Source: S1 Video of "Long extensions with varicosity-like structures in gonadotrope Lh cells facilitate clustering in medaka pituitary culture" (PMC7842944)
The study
The authors examine the shape and behaviour of Lh cells in intact pituitaries and in dissociated primary cultures. Earlier work had reported that these cells can form cellular extensions. They use a transgenic line, tg(lhb:hrGfpII), in which green fluorescent protein (Gfp) is driven by the lhb promoter, so green cells are taken to be Lh cells. Gfp fills the whole cell; it is not linked to the hormone itself.

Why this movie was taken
It follows untreated Lh cells from adult female pituitaries, enzymatically and mechanically dissociated and plated on poly-L-lysine-coated glass. It is a single-panel confocal time-lapse of the green channel, started immediately after seeding, one frame every 3 min for about 17 h. The related figure follows four Lh cells. Other pituitary cell types may be present but do not carry Gfp. No clock or scale bar is visible in the two frames supplied; the related figure has a 10 µm bar.

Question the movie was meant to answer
How do the shape, position and mutual relations of individual Lh cells change, if at all, during the first hours in culture?

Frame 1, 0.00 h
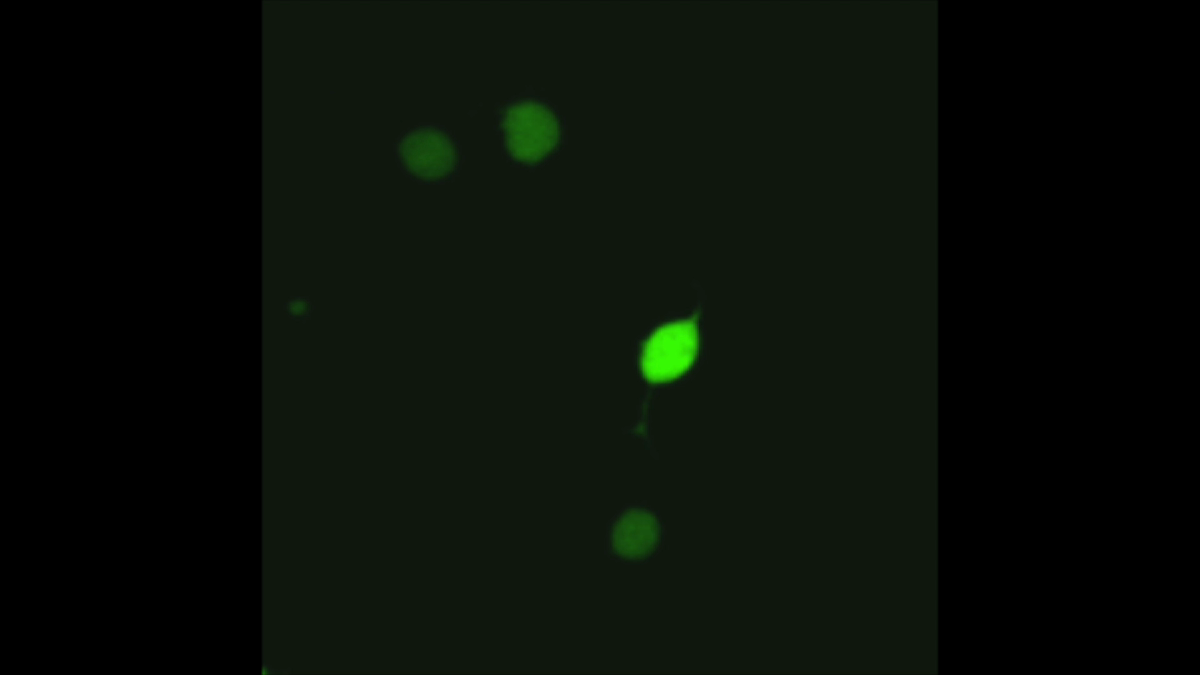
Lh cells are the pituitary gonadotropes that release luteinizing hormone to drive ovulation and sex-steroid production. In teleosts generally, Gnrh from brain nerve endings reaching the pituitary raises their calcium and triggers exocytosis, and gonadotropes can also signal to one another through direct contacts. Dissociation has removed that innervation and those neighbours, and poly-L-lysine now holds the cells to the glass by charge. The movie therefore asks what isolated cells do unprompted: whether they extend processes, move or reconnect. Gfp fills the cytoplasm, so it traces cell shape, including thin processes, but not hormone release; other pituitary cell types would be invisible.

At the start, four Lh cells lie apart with no visible contacts. Three are rounded, as expected when cells lose their attachments, although the larger of the upper pair has a slightly ragged edge, perhaps early membrane protrusions. The fourth is already spindle-shaped and bipolar, with a short tapering process at one pole and, at the other, a longer thin one that swells and seems to fork near its tip, rather like a small growth cone. It may have kept these from the tissue or grown them while settling. Its much stronger Gfp signal probably reflects more accumulated reporter, though focal height could contribute.

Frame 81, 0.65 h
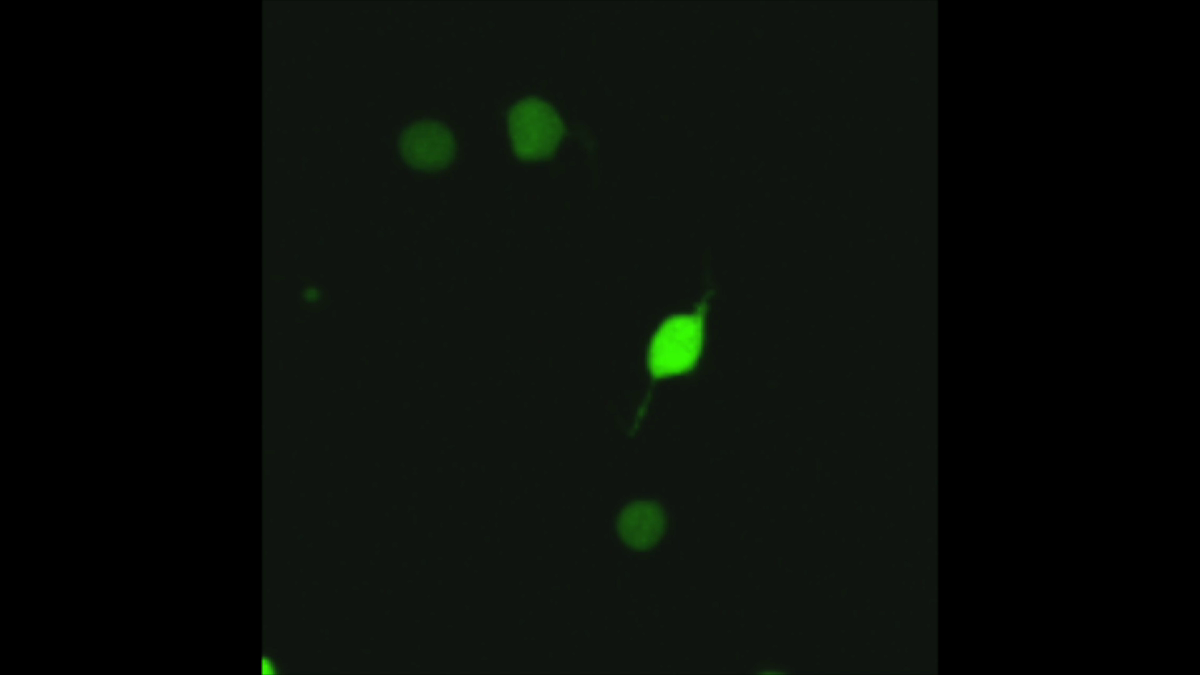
The Lh cells are protruding without any hormonal prompt, but unequally. The larger cell of the upper pair bears out the suggestion that its ragged edge was early protrusion: it holds a faint process toward its neighbour for much of the interval, then loses it and shows a new one on the opposite side as its outline becomes angular. Switching sides within minutes suggests exploratory, probably actin-driven protrusion that has not found stable adhesion, although faint processes can also leave the focal plane.

The bipolar cell keeps its axis. Its longer process loses the forked tip and swings slightly, ending as a tapered strand with a swelling along it but little net advance. The opposite process becomes thicker near the body and more extended, probably as cytoplasm moves in. Persistent, remodelling shafts suggest microtubule support, which Gfp cannot show.

The other two cells remain rounded. All bodies shift slightly in a similar direction, more like drift than migration, and no contacts have formed.

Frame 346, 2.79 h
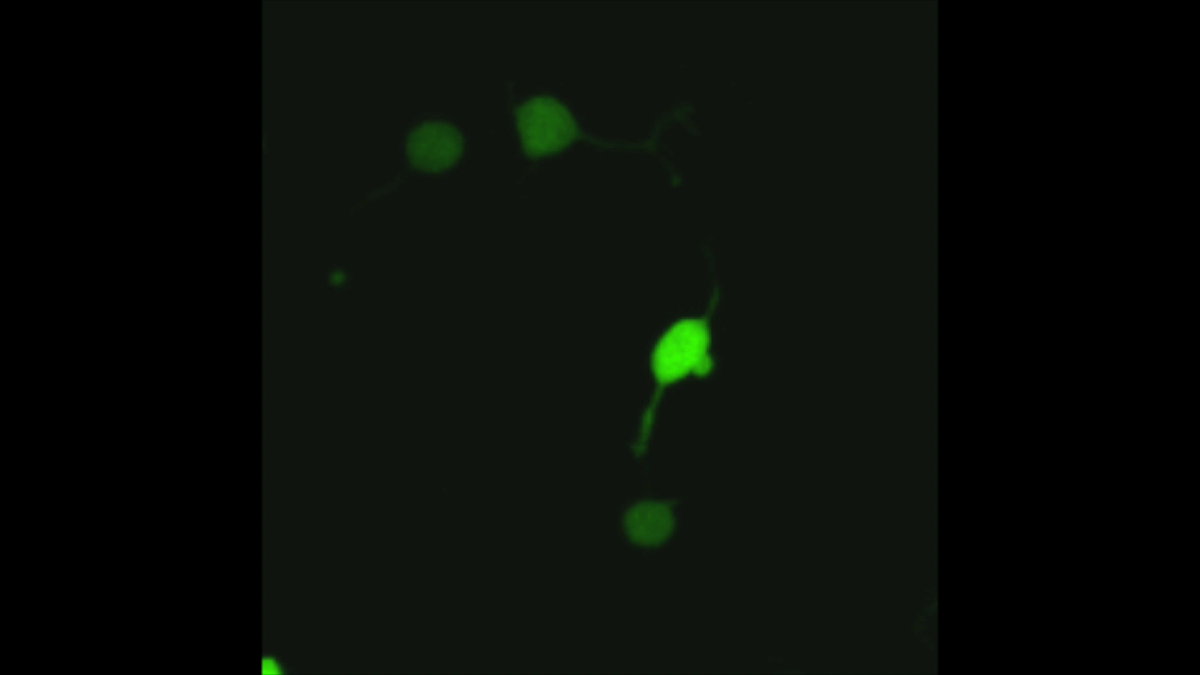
All four Lh cells have now protruded without added hormone, so the ability is shared and only its timing differs. The larger upper cell has stabilised its later process, revising the picture of purely unanchored probing: the shaft lengthens, branches by about 1.7 h, and now reaches roughly two cell diameters. The shaft persists while its branches keep rearranging, suggesting microtubule consolidation behind actin-driven tips.

The bipolar cell shortens its longer process into a thick stub whose fine filaments sweep from side to side. One spans the gap to the lower cell at about 1.65 h and is gone within minutes; another faintly bridges it at 2.79 h, beside a short new spike on the lower cell. These look like brief touches that do not yet hold, and they pull neither body. A rounded bulge on the bipolar cell's flank persists for over 40 minutes, longer than typical blebs, perhaps from local cortical weakness.

The smaller upper cell sends a faint process away from its Lh neighbour. Transmitted light of the same culture (S2 video) shows unlabelled pituitary cells lying ahead of this process and at one branch tip of the larger upper cell, so Lh partners are not the only targets within reach. The bodies barely move, so exploration occurs through processes rather than migration.

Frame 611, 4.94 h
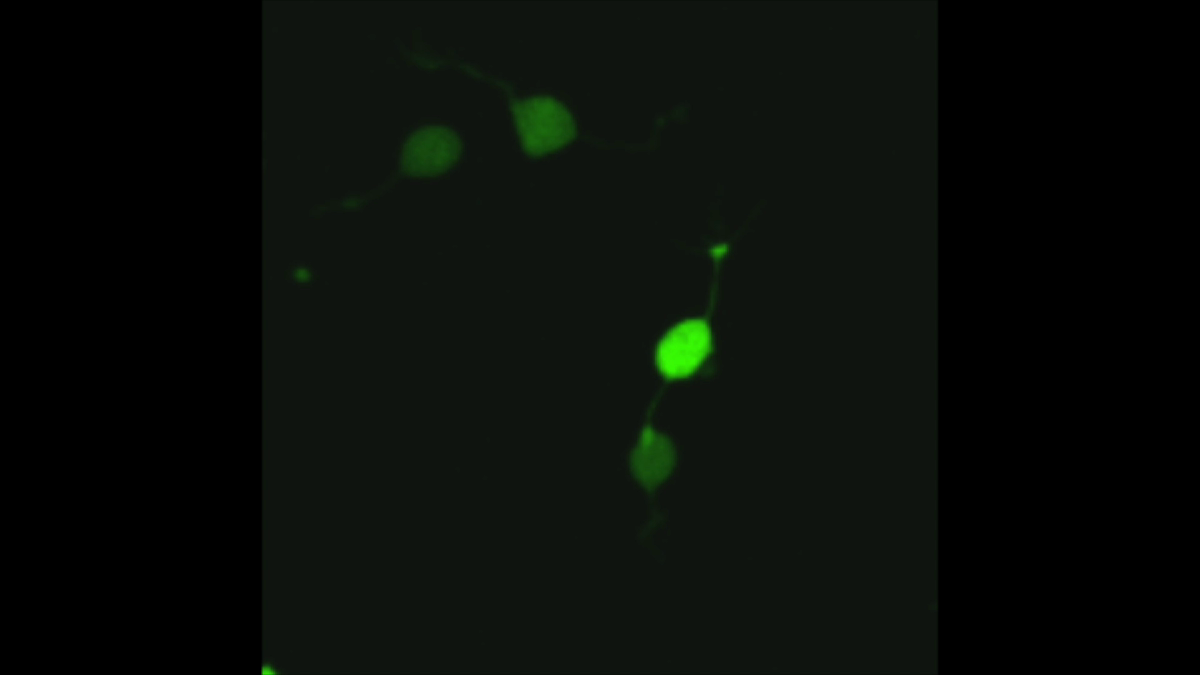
Two Lh cells have connected, and the contact appears to move one of them. The bipolar cell's fine filament holds the lower cell, which becomes pear-shaped toward it by 3.87 h. The process's swelling then advances to the contact. After 4.23 h the lower cell shifts faster, covering about 6 µm by 4.94 h, while the shaft shortens and the bipolar body stays put. This suggests towing by a contractile, probably actomyosin-driven process, although active crawling remains possible. The lower cell's faint tail may be a retraction fibre or a new process. It stays dim, so nothing suggests cytoplasmic fusion.

The Lh cells grip unlabelled cells as well. Transmitted light of the same culture (S2 video) shows the bipolar cell's opposite process landing on a large unlabelled cell, where its Gfp-rich tip flattens and spreads fine filaments from about 3.9 h. That hold probably helps anchor the bipolar body. The smaller upper cell's process reaches another unlabelled cell by about 3.4 h and its body elongates along it. The larger upper cell's shaft thins as a long new process grows opposite and ends on a third.

The flank bulge loses its Gfp abruptly after 3.51 h but remains as a sphere in transmitted light, which fits a sealed-off, leaking bleb.

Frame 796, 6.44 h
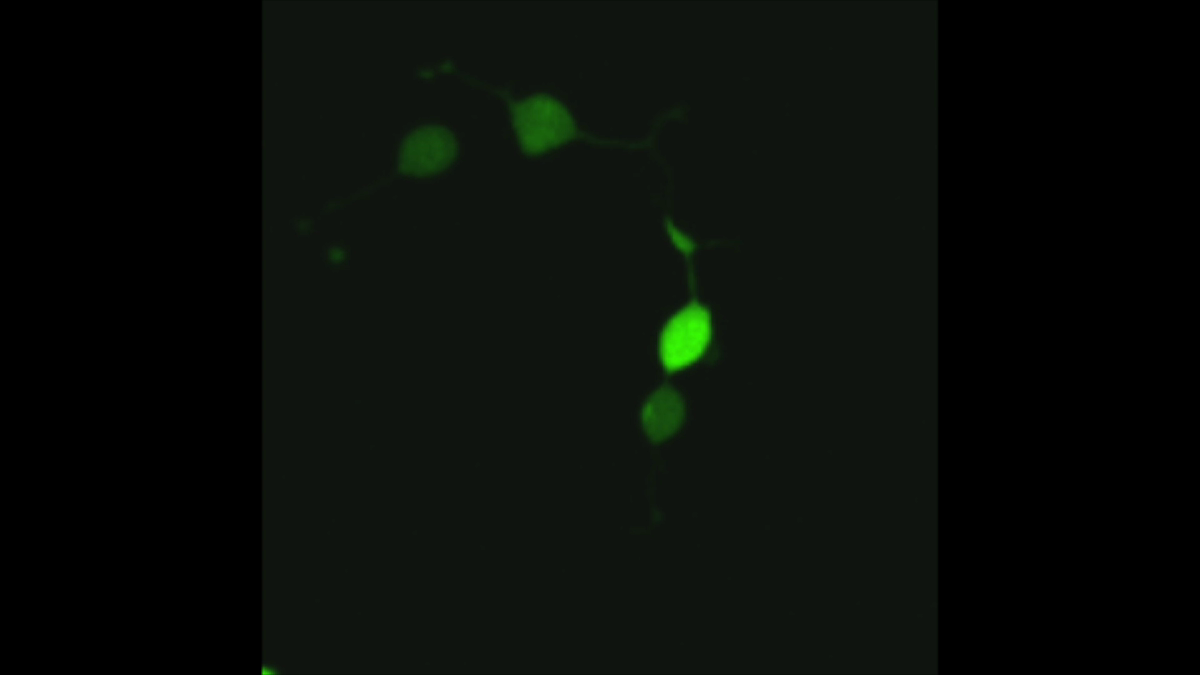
The Lh cells are probably joining into a chain: contact brings two bodies together, and a second link appears to form. The lower cell closes a further 6 µm on the bipolar cell by about 5.9 h, leaving a short neck, while its tail stretches from a nearly fixed tip. This favours towing against a trailing adhesion over active crawling. The bipolar cell's Gfp-rich ending passes along the lower cell to its far pole by 5.44 h, then returns partway, so it probably explores that cell's surface. The two cells remain very different in Gfp, again arguing against fusion.

At its other end, the bipolar cell's growth-cone-like tip does not cross open glass: transmitted light of the same culture (S2 video) shows it spreading around the margin of the large unlabelled cell it had gripped, toward the larger upper cell, by 5.93 h. Its bowed shaft then straightens and its body narrows and moves slightly that way, as if pulled by this adhesion. From about 6.25 h a faint thread follows the same margin and bridges to the upper cell's process, whose shaft then carries more Gfp.

The larger upper cell's opposite process becomes beaded but still ends on an unlabelled cell, and the smaller upper cell's process stays attached to another while its body begins to shift along it.

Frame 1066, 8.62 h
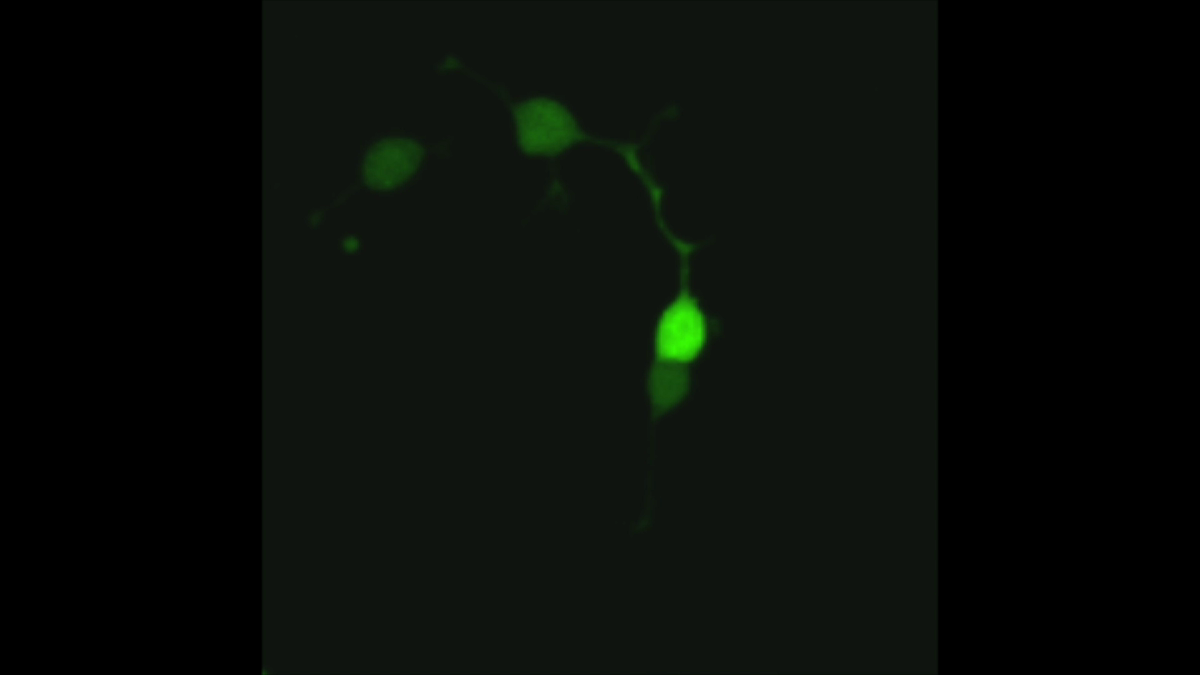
The Lh cells tighten their chain. The bipolar cell's growth-cone-like ending stretches, then advances along the faint bridge as a Gfp-rich swelling on a thin strand, reaching near the upper cell's branch point by 8.26 h. By 8.62 h a continuous Gfp-containing strand spans the gap, supporting the suspected second link. Transmitted light of the same culture (S2 video) shows that the first, curved part of this route hugs the large unlabelled cell, which stays still; only beyond it can the partner process serve as the track. Overlap cannot prove a membrane junction.

At the other end, the neck stays thin until about 8.1 h, then widens roughly fivefold in half an hour into a broad, flat interface, suggesting adhesion zippering with contraction. The Gfp-rich patch on the lower cell's flank fades, consistent with withdrawal of the exploring process. The sharp Gfp step again argues against fusion.

After 8.26 h, the smaller upper cell's body jumps toward its nearly fixed process tip. That tip is anchored on an unlabelled cell, and the body now closes against it, so Lh cells probably also pull themselves onto non-Lh partners. A short, fan-tipped process appears behind it. The larger upper cell stays put but sends a new branched process to a small, round unlabelled cell.

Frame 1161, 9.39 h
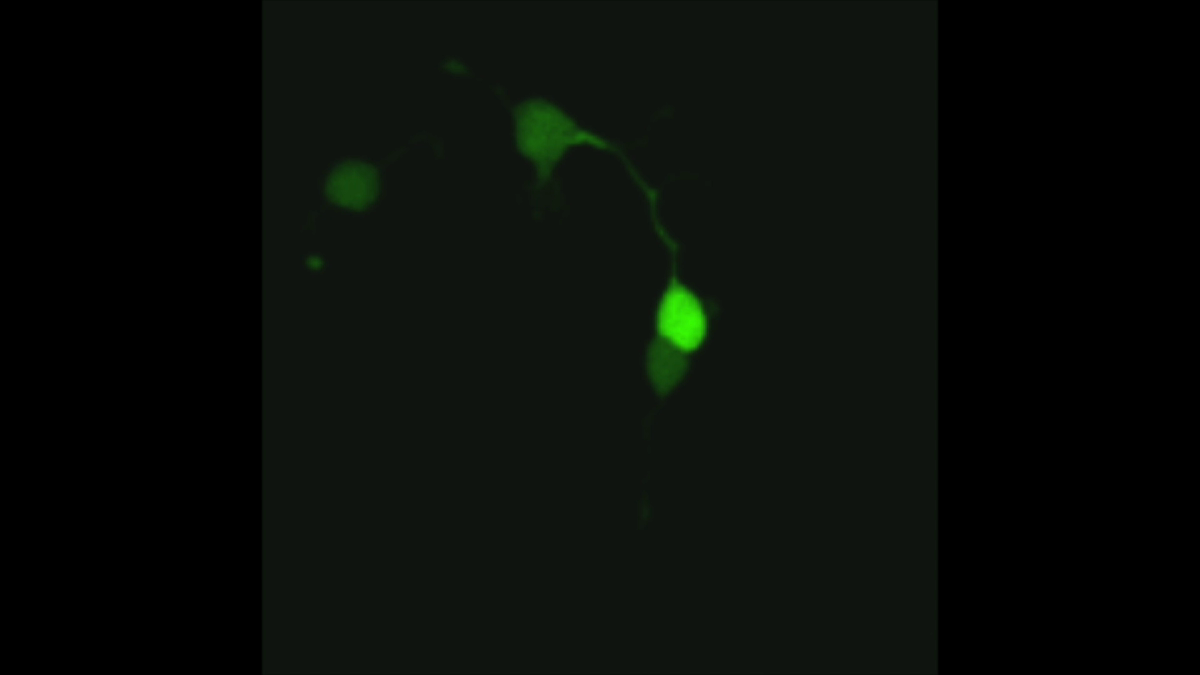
The chain's second link now reaches a cell body, and tension along it may be starting to gather the cells. The Gfp-rich ending attributed to the bipolar cell passes the old branch point by 9.00 h and reaches the larger upper cell's margin by about 9.3 h, thinning the strand behind it. This supports guidance along the partner's process on this last stretch, though a junction remains unproven.

Only after 9.13 h does the bipolar body clearly shift toward that cell; the lower cell follows and tilts against its flank, while its tail tip stays almost fixed. The order suggests pulling through the link, with adhesion carrying the lower cell along.

The larger upper cell barely moves but starts to haul in a non-Lh cell. Its newest process curls around the small unlabelled cell seen in transmitted light of the same culture (S2 video), then shortens to a broad cone as that cell begins to approach.

The smaller upper cell continues away from the Lh chain because it is settling against its own unlabelled partner. It rounds up as its leading process shortens, while the fan-tipped process behind it is drawn out into a strand. A nearby Gfp-containing fragment lies on that partner's surface, which explains why the two shift together.

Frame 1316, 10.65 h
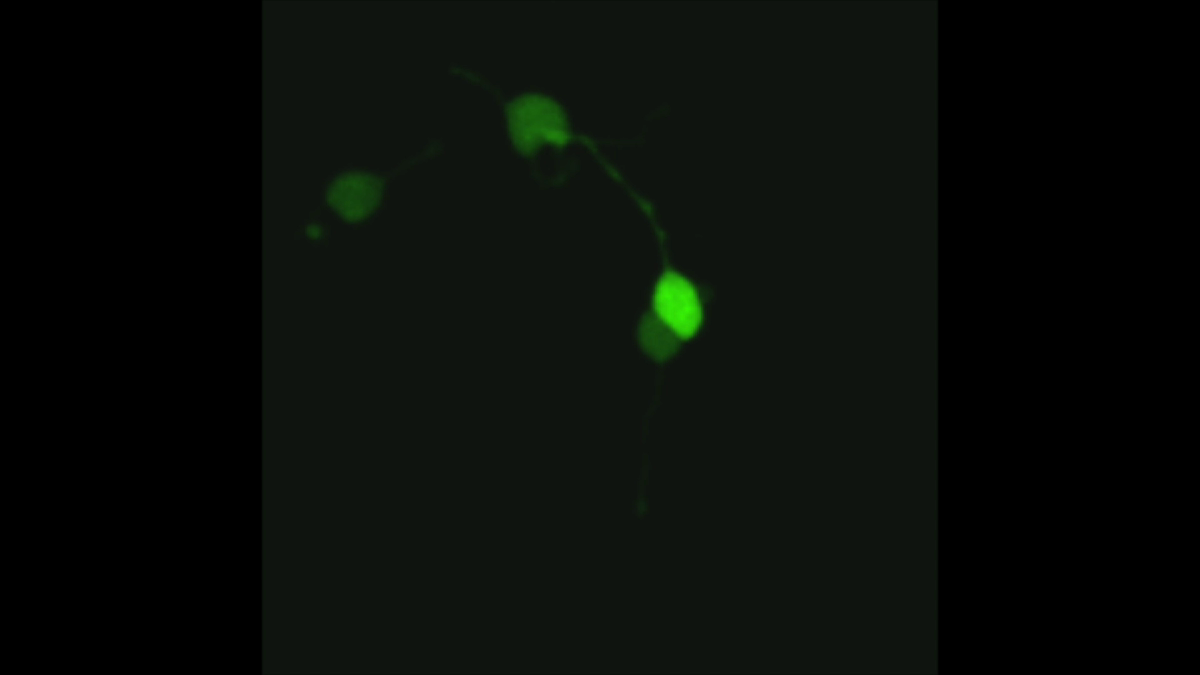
The chain's second link is now under tension, and the upper cell seems to pull back. The kinked strand straightens into a smooth, beaded arc as the bipolar and lower cells are drawn along it. The arc persists because the strand bends around the margin of the large unlabelled cell, seen in transmitted light of the same culture (S2 video). The larger upper cell shifts slightly the other way, toward its opposite process, whose tip retreats to a fine thread but still reaches an unlabelled cell. The Gfp-rich ending now overlaps this cell's body, so it may be exploring its surface, as it did on the lower cell.

The lower cell swings against the bipolar cell's flank, broadening their interface. Its tail still holds, and it briefly becomes pointed near 10.2 h, suggesting elastic opposition.

The upper cell's broad cone withdraws, leaving a thin process that hooks, then closes into a ring. The ring outlines the small unlabelled cell, which has been drawn about 6 µm to the upper cell's body and indents it. Wrapping and retraction together probably make this a heterotypic contact.

The smaller upper cell stops advancing once it is seated against its unlabelled partner and tapers toward its trailing strand. The fragment jumps toward it along that partner after 9.81 h.

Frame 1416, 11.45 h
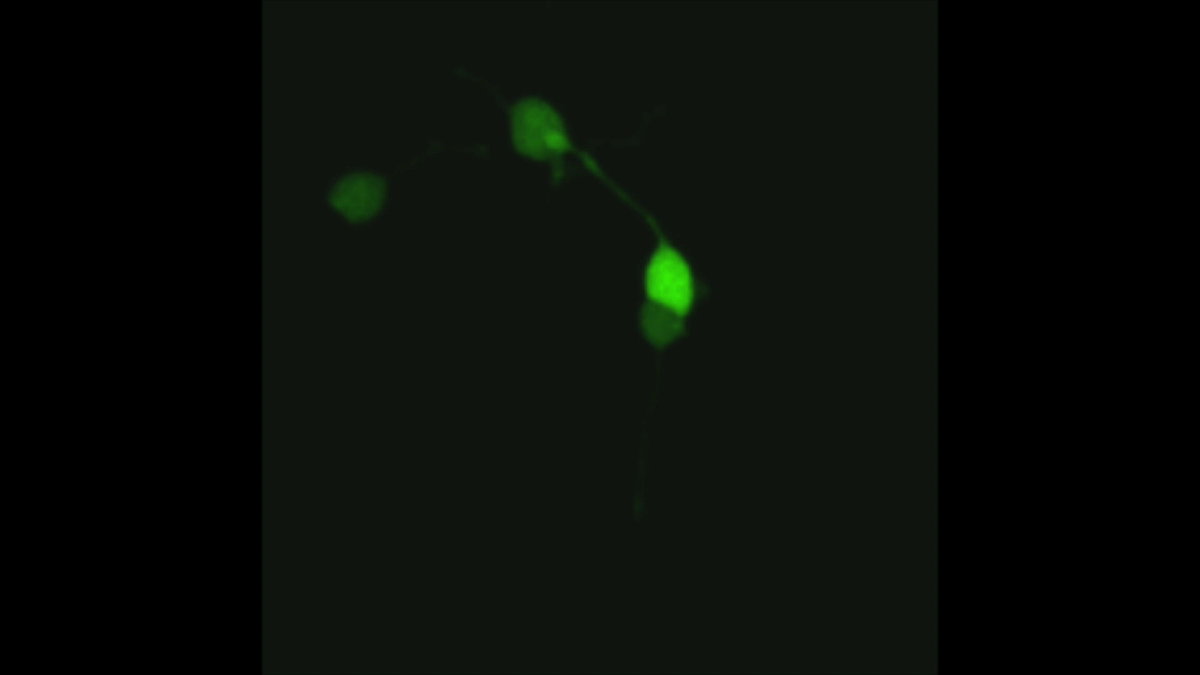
The chain's second link keeps shortening and pulls the bipolar cell toward the larger upper cell. By 10.78 h the strand has lost its bend at the old branch point, while that cell's faint side branch stays in place, so a local adhesion probably released. The remaining bend lies where the strand rounds the large unlabelled cell (S2 transmitted light of the same culture), and it opens out, mostly by 11.45 h, as the bipolar body comes alongside that cell. The lower cell moves less and swings from the flank back to the bipolar cell's rear pole, as expected between that pull and its still-anchored tail. The Gfp-rich ending gathers into a compact patch at the upper cell's edge, perhaps an adhesion site.

The upper cell's ring collapses by 10.91 h and leaves a short process, but the unlabelled cell it enclosed stays pressed against the body. The process therefore withdraws after delivering its target, and cell-to-cell adhesion probably holds it.

The smaller upper cell stays against its own unlabelled partner, while its trailing strand now extends toward the larger upper cell without visibly touching it, so it is probably a growing process rather than only a passive remnant. The fragment reaches this cell's body by 11.32 h and is then indistinguishable from it; it may be reabsorbed or simply overlapping.

